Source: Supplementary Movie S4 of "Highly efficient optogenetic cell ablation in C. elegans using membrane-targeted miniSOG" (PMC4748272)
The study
The authors work with miniSOG, a genetically encoded protein that makes reactive oxygen species under blue light and is used as a tool for cell ablation. In living C. elegans they compare versions sent to different places in the cell, in several tissues, with and without blue light.

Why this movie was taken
It is one of a set comparing miniSOG versions in the adult epidermis. These animals carry Pcol-19-myr-miniSOG: the col-19 promoter drives expression in the adult epidermis, and a predicted myristoylation signal from NCS-2 targets miniSOG to membranes. Young adults on an agar plate are seen in greyscale, with no fluorescent marker shown. Left panel: before illumination. Right panel: immediately after 4 min of blue light pulsed at 2 Hz (about 460 nm, about 2 mW/mm²). It is not stated whether both panels show the same individuals. The printed clock runs from 00:00 to 01:00, read as min:s (the legend gives time in min), about 1 s per frame. No scale bar.

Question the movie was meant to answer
How do the posture and movement of these animals compare before and after blue light?

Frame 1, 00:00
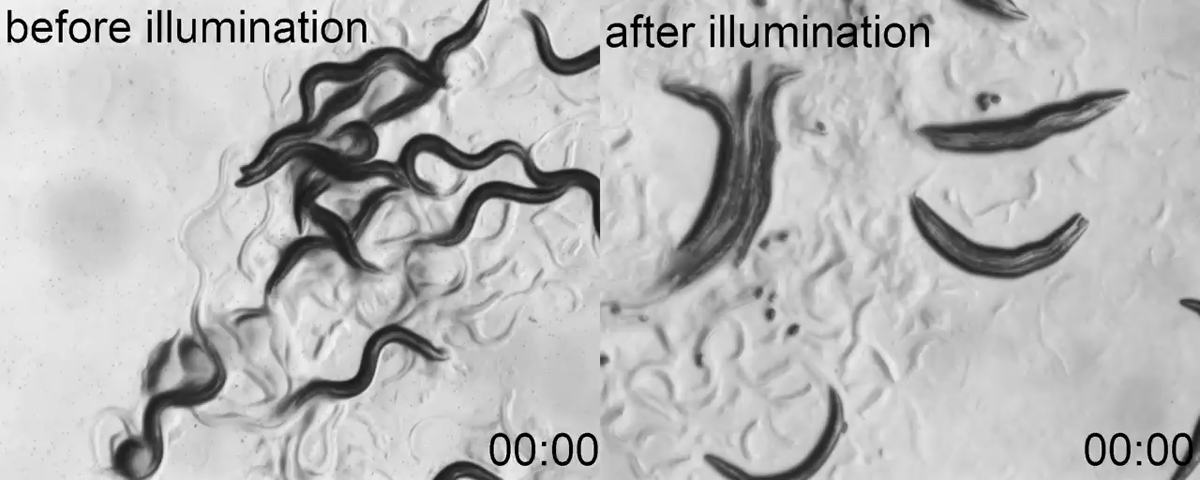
An adult C. elegans moves by passing dorsoventral bends along its body: motor neurons contract body-wall muscle on one side while relaxing the other, and internal pressure held by a flexible cuticle turns that shortening into bending. The epidermis, largely the syncytial hyp7, secretes the cuticle, links muscle to it through attachment structures, and serves as the body's barrier. Here the col-19 promoter puts membrane-targeted miniSOG in that tissue, so blue light should generate reactive oxygen species right beside epidermal membrane lipids and proteins. The test is whether damage to skin alone, with no miniSOG in nerve or muscle, alters whole-animal posture and movement.

Before illumination, the worms hold several alternating bends along smooth, slender bodies, as expected of working neuromuscular patterning, and their grooves in the bacterial lawn record earlier crawling. After illumination, the adults have lost those waves: they lie straight or in one shallow arc, some packed lengthwise into a bundle. The two thickest bodies, one straight and one arced, are probably pairs of worms held side by side, perhaps by the water film: each is almost twice as wide as a single illuminated adult, lengthwise seams run along it, and the arced one ends in two tips. The lone adult at the lower edge is about as slender as worms before light, so the frame gives no clear sign of shrinkage or hypercontraction. The straight pair has a slight offset at midbody. A single frame shows posture only, so whether these worms can still move remains open.

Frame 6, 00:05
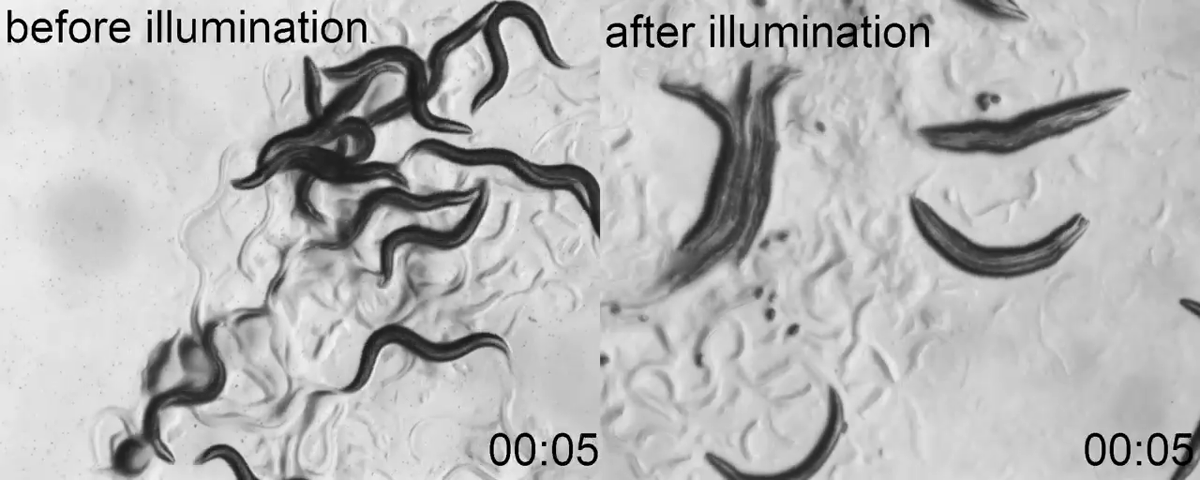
Before illumination, the neuromuscular system is driving active crawling. The isolated lower worm advances for about four seconds, its body sliding through bends that stay nearly fixed on the agar. This is what happens when waves of muscle contraction pass from head to tail as fast as the body moves forward, so little thrust is lost to slipping. By 00:05 its front end has drawn back along the same path, apparently starting a reversal, so these animals can probably also switch wave direction. Worms in the group slide past one another and change their bends.

After illumination, no adult advances or swings an end over the same five seconds, but the bodies are not rigid. The straight pair's midbody offset flattens by about 00:04, a shallow bend then appears nearer its blunt end at 00:05, and the bundle's left-hand worm dips near its tip at 00:01. These shifts are only about 1% of body length. Some muscle is therefore probably still contracting weakly, without the force or coordination needed to crawl. Epidermal damage could cause that through internal pressure, muscle attachment, or the ionic environment of muscle and nerve, all of which are guesses.

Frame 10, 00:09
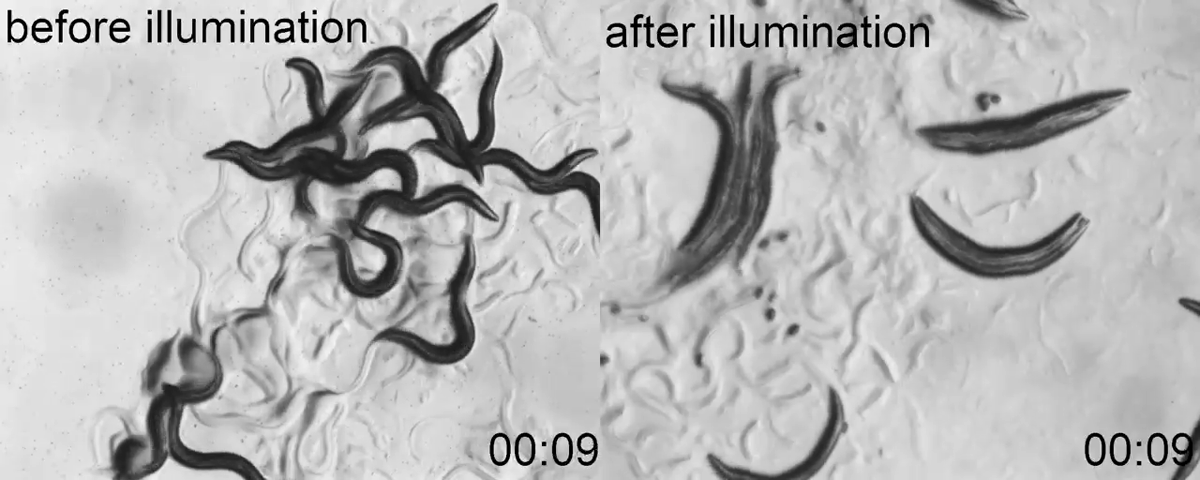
Before illumination, the motor circuit is not only driving crawling but also changing direction. One worm in the middle of the group slides backward along its own track for about two seconds, then curls the opposite end into a deep hook that reaches back to its own body. In other work, a reversal is often coupled to an omega turn, begun by a steep ventral head bend as forward movement resumes (PMC3614513). It is probably that here, though head and tail cannot be told apart. The lower worm's rear end follows the path of its mid-body while its leading end swings toward the group.

After illumination, no adult travels in nine seconds, enough for several bend cycles in a crawling worm, yet weak local bends continue. The straight pair's shallow bend near its blunt end fades after about 00:07, the bundle's left-hand worm dips behind its tip at 00:08, and the lone adult at the lower edge bends slightly near one tip by 00:09. Because several bodies do this and then recover, weak muscle activity explains it better than death or steady collapse, although passive changes in pressure are possible. What is missing is a strong wave that travels along the body.

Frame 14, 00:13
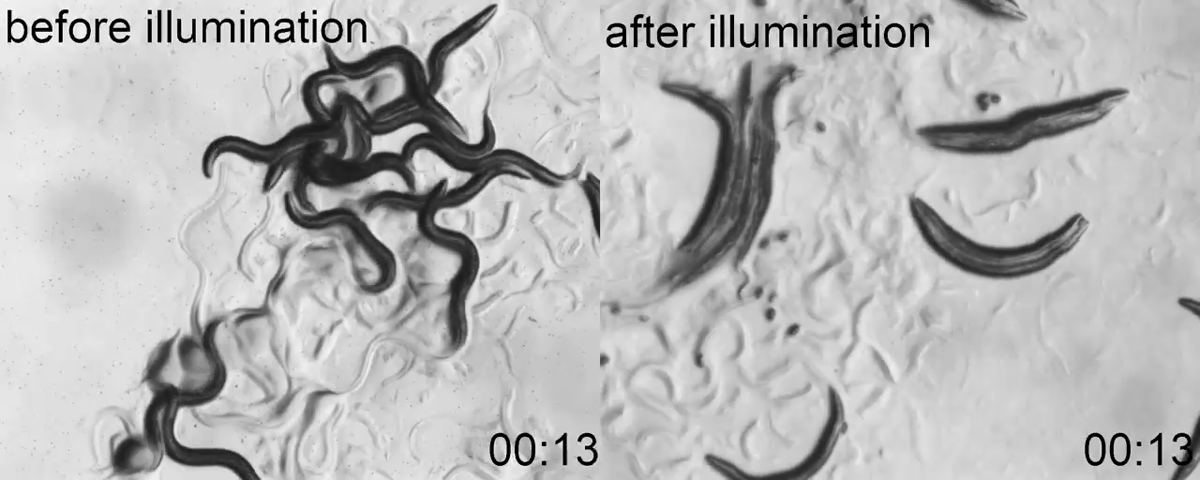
Before illumination, the middle worm completes its sharp turn and crawls off. Its tip passes the hook's other arm and leads away, and the rest of the body slides through the bend until, by 00:13, only the trailing end remains curled. This supports the omega-turn reading: the deep bend travels backward along the body as forward propulsion resumes. Its neighbour to the right sweeps its leading end to one side, then forward, drawing its rear through the following bends. Head steering and the body wave are therefore working together.

After illumination, the adults still do not crawl, but a tiny larva does: it emerges from under the lower end of the bundle at about 00:10 and by 00:13 pushes out in small alternating bends. In other work COL-19 expression is adult-specific (PMC10918475), so this larva should carry little or no epidermal miniSOG. Its crawling shows that the plate surface itself permits movement, though whether it received the blue light is unknown. The straight pair develops an abrupt midbody kink at 00:13, larger than its earlier bends, and the lone adult at the edge bends near its tip at 00:09-00:10. These fit weak muscle contraction, with passive buckling still possible.

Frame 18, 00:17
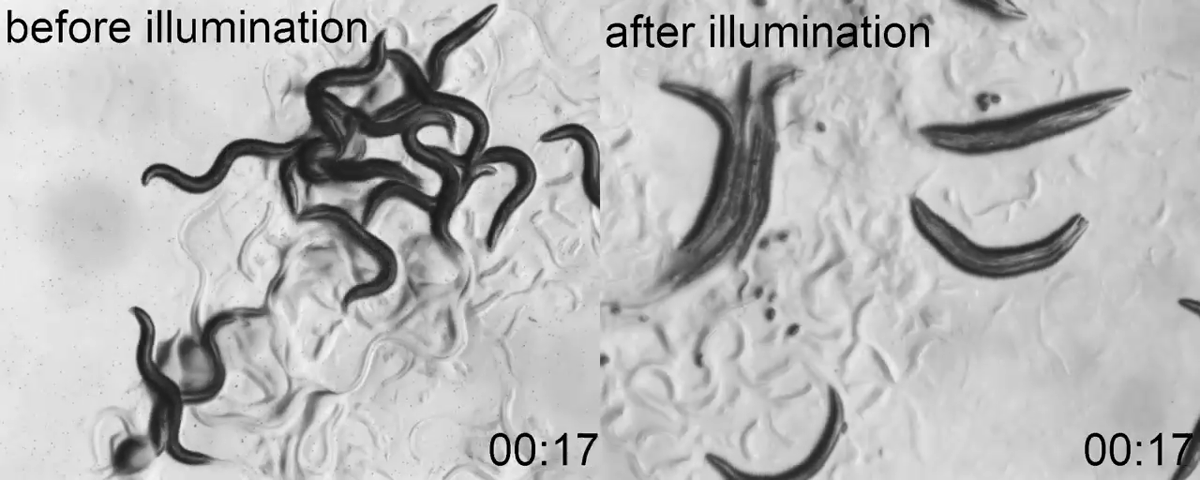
Before illumination, the motor circuits keep steering, reversing and propelling these worms. In the group, one worm folds its leading end back on itself, then opens the hook and heads off in the new direction, while another draws its tail up through its own curves and leaves an empty groove. The worm that has just made the sharp turn crawls on until about 00:15, then slides back along its track, its trailing end pushing out past the old hook by 00:17, a second reversal. Near the lower edge, a worm sends its front end onto fresh lawn and pulls its rear along.

After illumination, adult muscle seems to act in brief, isolated bouts. The straight pair's kink displaces its midbody by about 2% of body length at 00:14-00:15 and is gone by 00:17. The arced pair bends in two places at 00:16, easing within about two seconds, and the lone adult at the edge bends near its tip over the same seconds. Neither the kink nor these bends visibly travels, so coordination, internal pressure or muscle-to-cuticle force transmission has probably failed. The larva, about a quarter of an adult's length, stretches out from the bundle by 00:15 and then slides back, so a normal reversal programme runs in the same film of bacteria.

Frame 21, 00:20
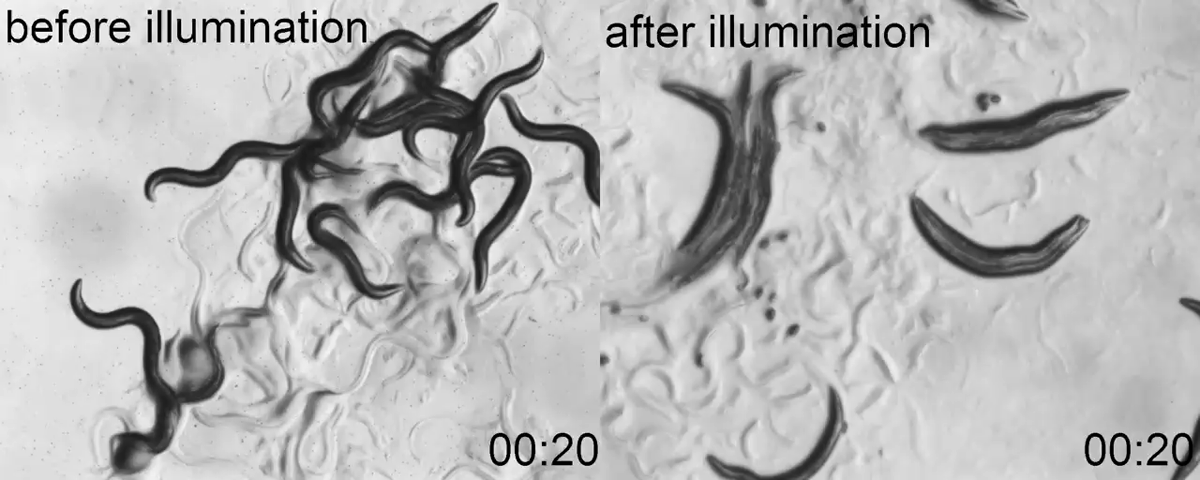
Before illumination, the motor circuits turn one worm around in about three seconds. Below the group, a worm curls one end into a tight hook by 00:18, runs that end back alongside its own body, and by 00:20 heads off on the reversed course while its rear slides through the bend. Coming straight after its reversal, this is probably another omega turn. In the group, one worm threads its leading end out onto open lawn and draws its body through its old loop, so propulsion copes with crowding. The worm near the lower edge swings its front end sideways and pulls its rear forward.

After illumination, weak bends keep appearing in one adult after another without producing locomotion. The bundle's left-hand worm kinks behind its tip at 00:19 and straightens within a second, and by 00:20 the lone adult at the edge and the arced pair each show a slight local bend. Bends this brief favour muscle twitches over slow pressure change. The larva backs up until about 00:19 and then hooks its tip at 00:20, so the contrast between coordinated larva and uncoordinated adults now lies within one field. Whether nerve, muscle or internal pressure fails in the adults remains unresolved.

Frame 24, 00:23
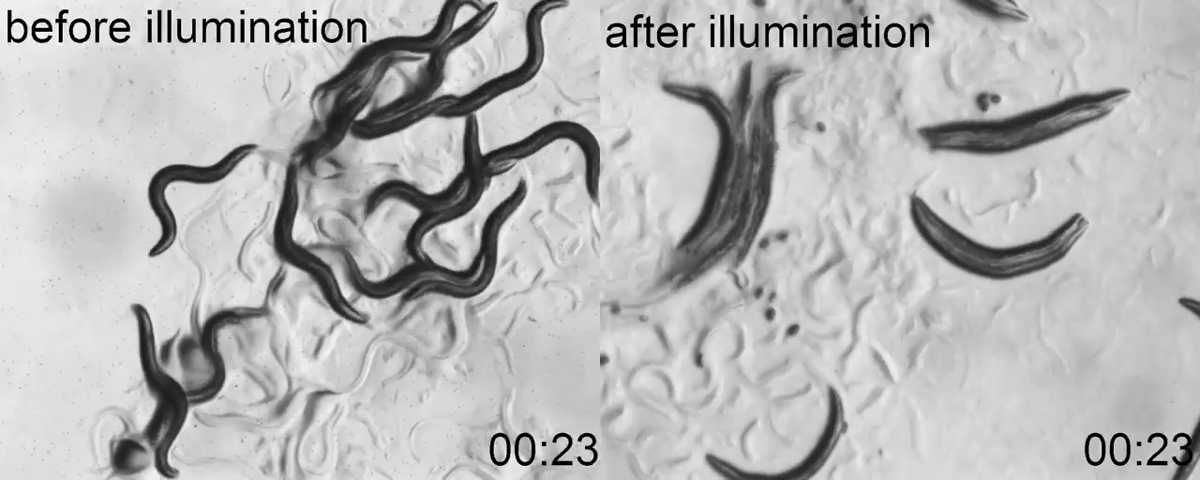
Before illumination, the motor circuits carry several worms smoothly through head-on encounters. The worm that had just turned below the group runs its rear out of the old hook, leaving an empty groove, while another slides out of its own arch from the opposite side. Their leading ends meet by 00:22 and the bodies slip past each other side by side, with waves intact. Water films tend to pull touching worms together on agar, so muscle is probably supplying enough thrust to overcome that drag. A further worm pulls its rear free of the group and crawls off to the left. From about 00:21, the worm near the lower edge withdraws its front end along its own track as its opposite end emerges behind, which fits another reversal.

After illumination, the larva folds its hooked tip back beside its body at 00:21-00:22 and by 00:23 leads off in a new direction, a reversal followed by an omega-like turn. Its motor circuits evidently work. No adult crawls, and their bending is faint: the straight pair alters slightly toward both ends by 00:23, while the lone adult's small bend eases. Adults too weak to pull apart would stay stuck to whatever they touch, which may be why so many still lie in contact.

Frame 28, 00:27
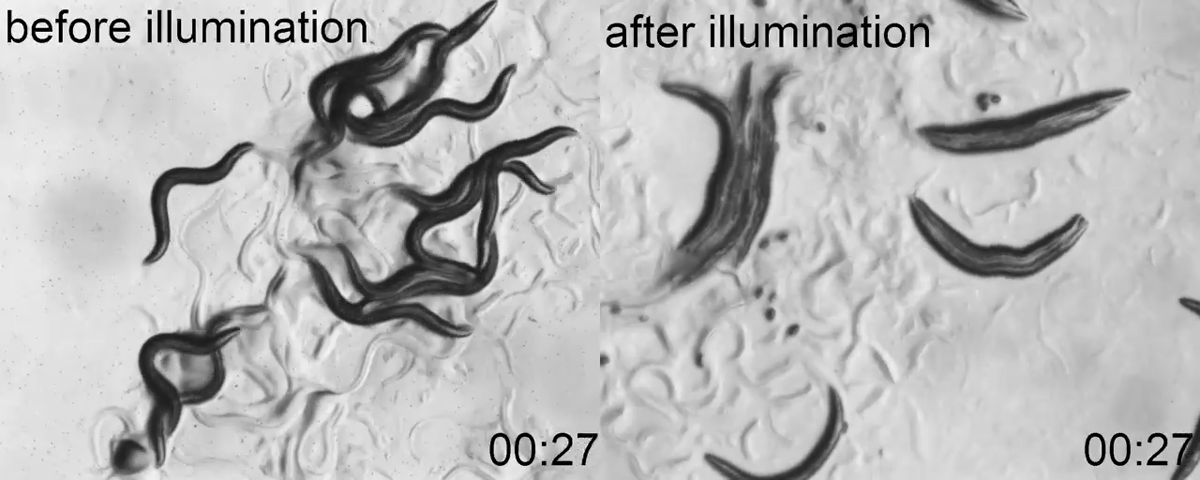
After illumination, some adult muscle probably remains excitable: the arced pair develops a small midbody kink by 00:27, about eleven seconds after its clearest earlier bend. A bend that fades and returns is hard to explain by steady collapse of a damaged body, so this again favours weak, intermittent contraction, though slow buckling as internal pressure changes is not excluded. The kink does not move the worms, so the adults' locomotor failure persists. The larva, meanwhile, completes its turn and crawls back to the bundle by about 00:26.

Before illumination, body waves still turn local bending into travel. The worm on the group's left side runs its leading end along its neighbours and draws its rear free. Above it, another withdraws its outer end toward the cluster, probably reversing. Near the lower edge, a worm curls its leading end over and follows the arch beside it. The isolated worm at left mostly swings one end, with its other end nearly stationary, so bending can occur without much propulsion in healthy animals too.

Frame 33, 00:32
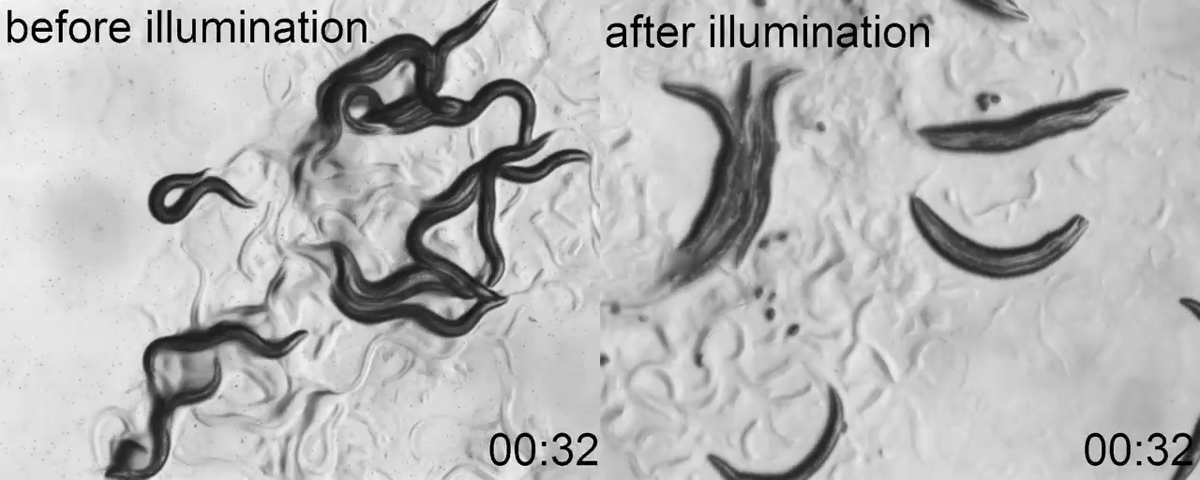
After illumination, adult body-wall muscle still seems able to shorten and relax, but not to assemble an effective wave. The arced pair's midbody kink relaxes by about 00:28-00:29. A second bend forms nearer its forked end at 00:30 and lies still closer to that end at 00:31-00:32 before fading, so activity may be shifting along the body, although separate twitches would look the same. The bundle's left-hand worm bends behind its tip at 00:29-00:30, the straight pair bends slightly beyond midbody, and the lone adult bends near one tip at 00:32. Such recurrence in every group of adults argues against death or steady collapse. No adult travels, and the larva has slipped out of sight beneath the bundle by about 00:32.

Before illumination, muscle can bend the body far more deeply. The isolated worm, which was mostly swinging one end, curls that end against its own body within about two seconds, then by 00:32 holds a loop with a free end pointing a new way, probably another omega-like turn. In the group, one worm hooks its leading end over and drives it down to touch a neighbour, and near the lower edge another pushes its front onto open lawn.

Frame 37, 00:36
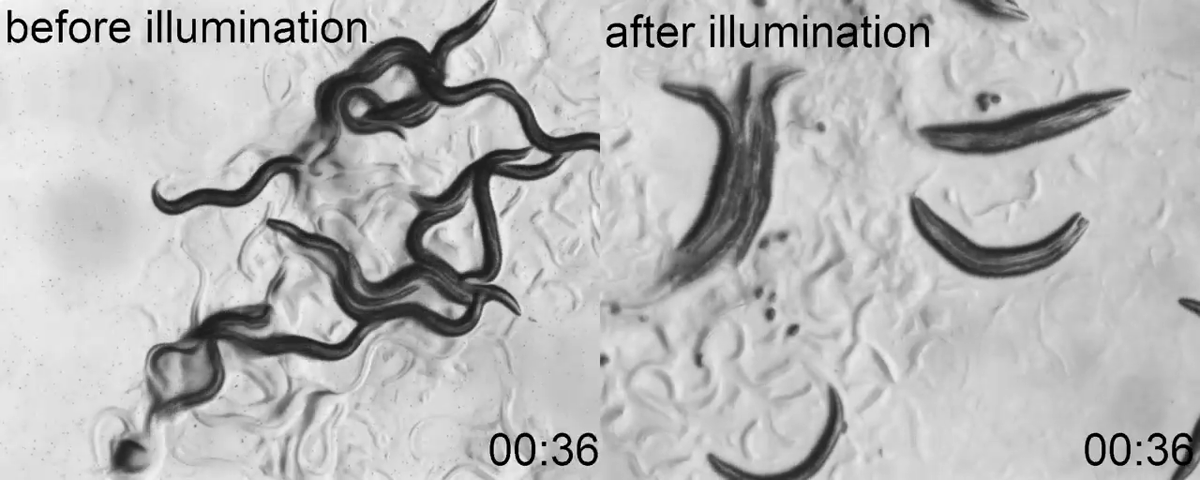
Before illumination, the motor circuits finish another turn and convert it straight into forward crawling. The isolated worm opens its loop between 00:33 and 00:34, sends its free end toward the group and draws its body after it. By 00:36 only a shallow hook remains at the trailing end, so the deep bend has passed backward along the body, supporting the omega-like turn I suggested. In the group, one worm slides its leading end onto open lawn while its body keeps to curves shared with the worm beside it. Contact and a common groove probably help align their bends. Below, a worm crosses the lawn until its front meets the group.

After illumination, no adult travels or swings an end. The straight pair's shallow midbody bend deepens a little at about 00:34 and eases by 00:36, the lone adult's bend near its tip relaxes, and the bundle's left-hand worm starts a new slight bend at 00:36. The arced pair changes only marginally. Any remaining muscle activity is still not organised into locomotion.

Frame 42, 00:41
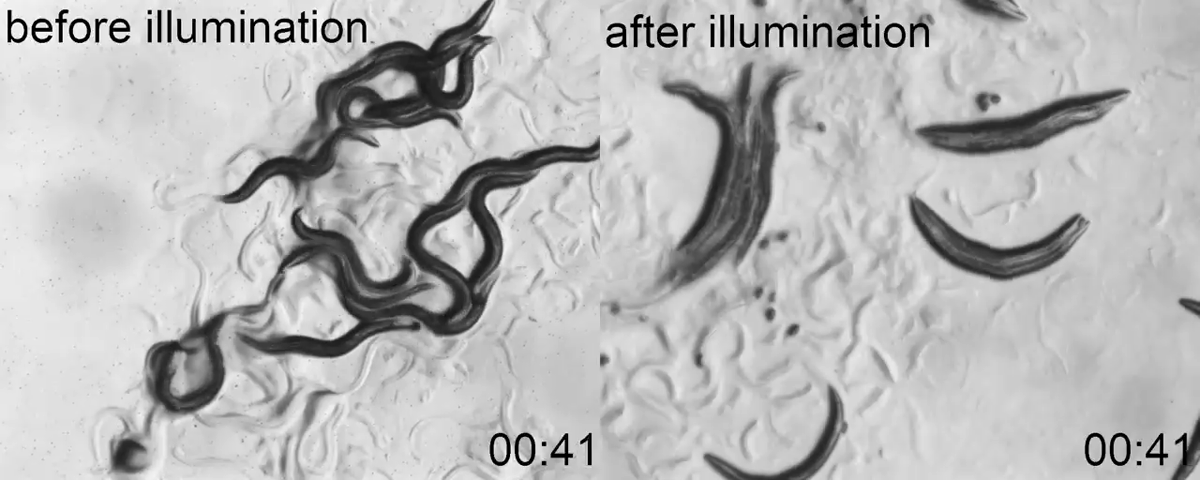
Before illumination, the motor circuits keep matching bending to each worm's route. Below the group, a worm draws its rear in and by 00:41 its body fills a nearly closed ring. It runs along the loop already grooved into the lawn, so the groove probably helps hold the curve while a sustained bend drives the turn. In the upper cluster, an outstretched end pulls back by 00:39. A tight hook then forms there and folds up against the cluster, which could be a reversal leading into a turn, although overlapping bodies leave open that the hook belongs to another worm. The formerly isolated worm keeps crawling into this cluster, its rear straightening out of the shallow hook as it follows.

After illumination, the clearest adult activity is in the bundle: its left-hand worm bends behind its tip at 00:36-00:37, recovers, and at 00:40-00:41 throws the same stretch into a small S. That repeats its earlier bends and involves an end of the body, so residual contraction is not confined to midbody. The straight pair regains a slight bend between midbody and its pointed end, and the arced pair a faint one at 00:41. No adult moves forward or backward.

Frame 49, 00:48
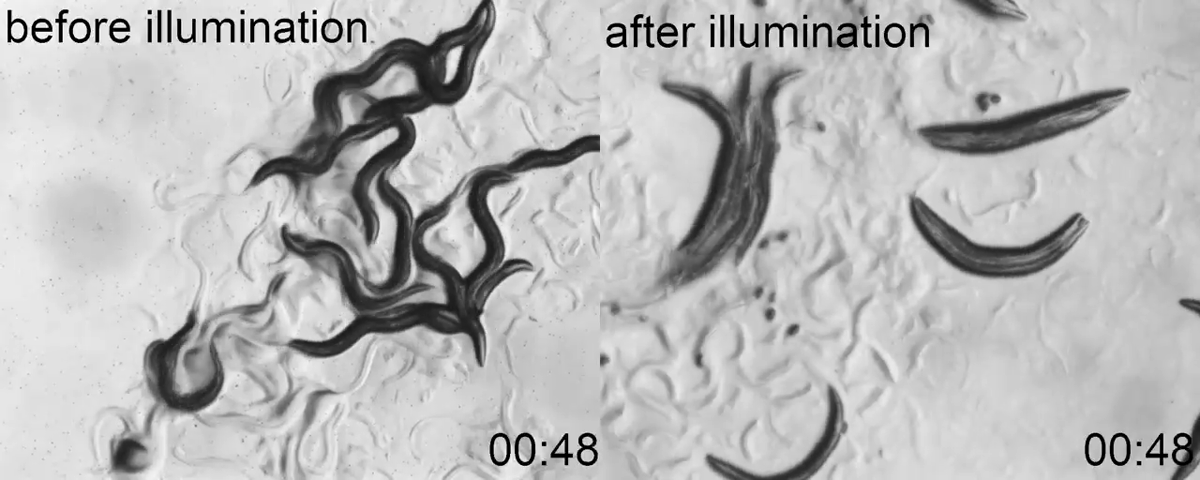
Before illumination, the motor circuits send two worms toward each other across the open lawn and keep their waves going through the encounter. One worm from the lower group pushes its leading end toward the upper cluster while its rear slides through curves shared with a neighbour. From about 00:44 to 00:46 another worm sends an end out of the cluster. The tips meet at about 00:46, and by 00:48 the bodies lie side by side, so contact triggers no visible withdrawal. The cluster's long-standing small loop opens as this worm emerges. The separate hook at the cluster's far side winds into a tight ring at 00:45 and loosens again without leaving, so it has not completed a turn. The ring-shaped worm below opens its loop slightly but stays largely in place.

After illumination, one weak bend in the straight pair seems to travel. It lies between midbody and the pointed end at 00:41 and moves toward the blunt end through midbody by 00:47-00:48, about a fifth of body length in seven seconds. The pointed tip also flexes briefly at 00:46-00:47. A moving bend suggests that some sequential muscle activation survives, though slow shape relaxation in two attached bodies could look similar. It is far too weak and slow to move the adults.

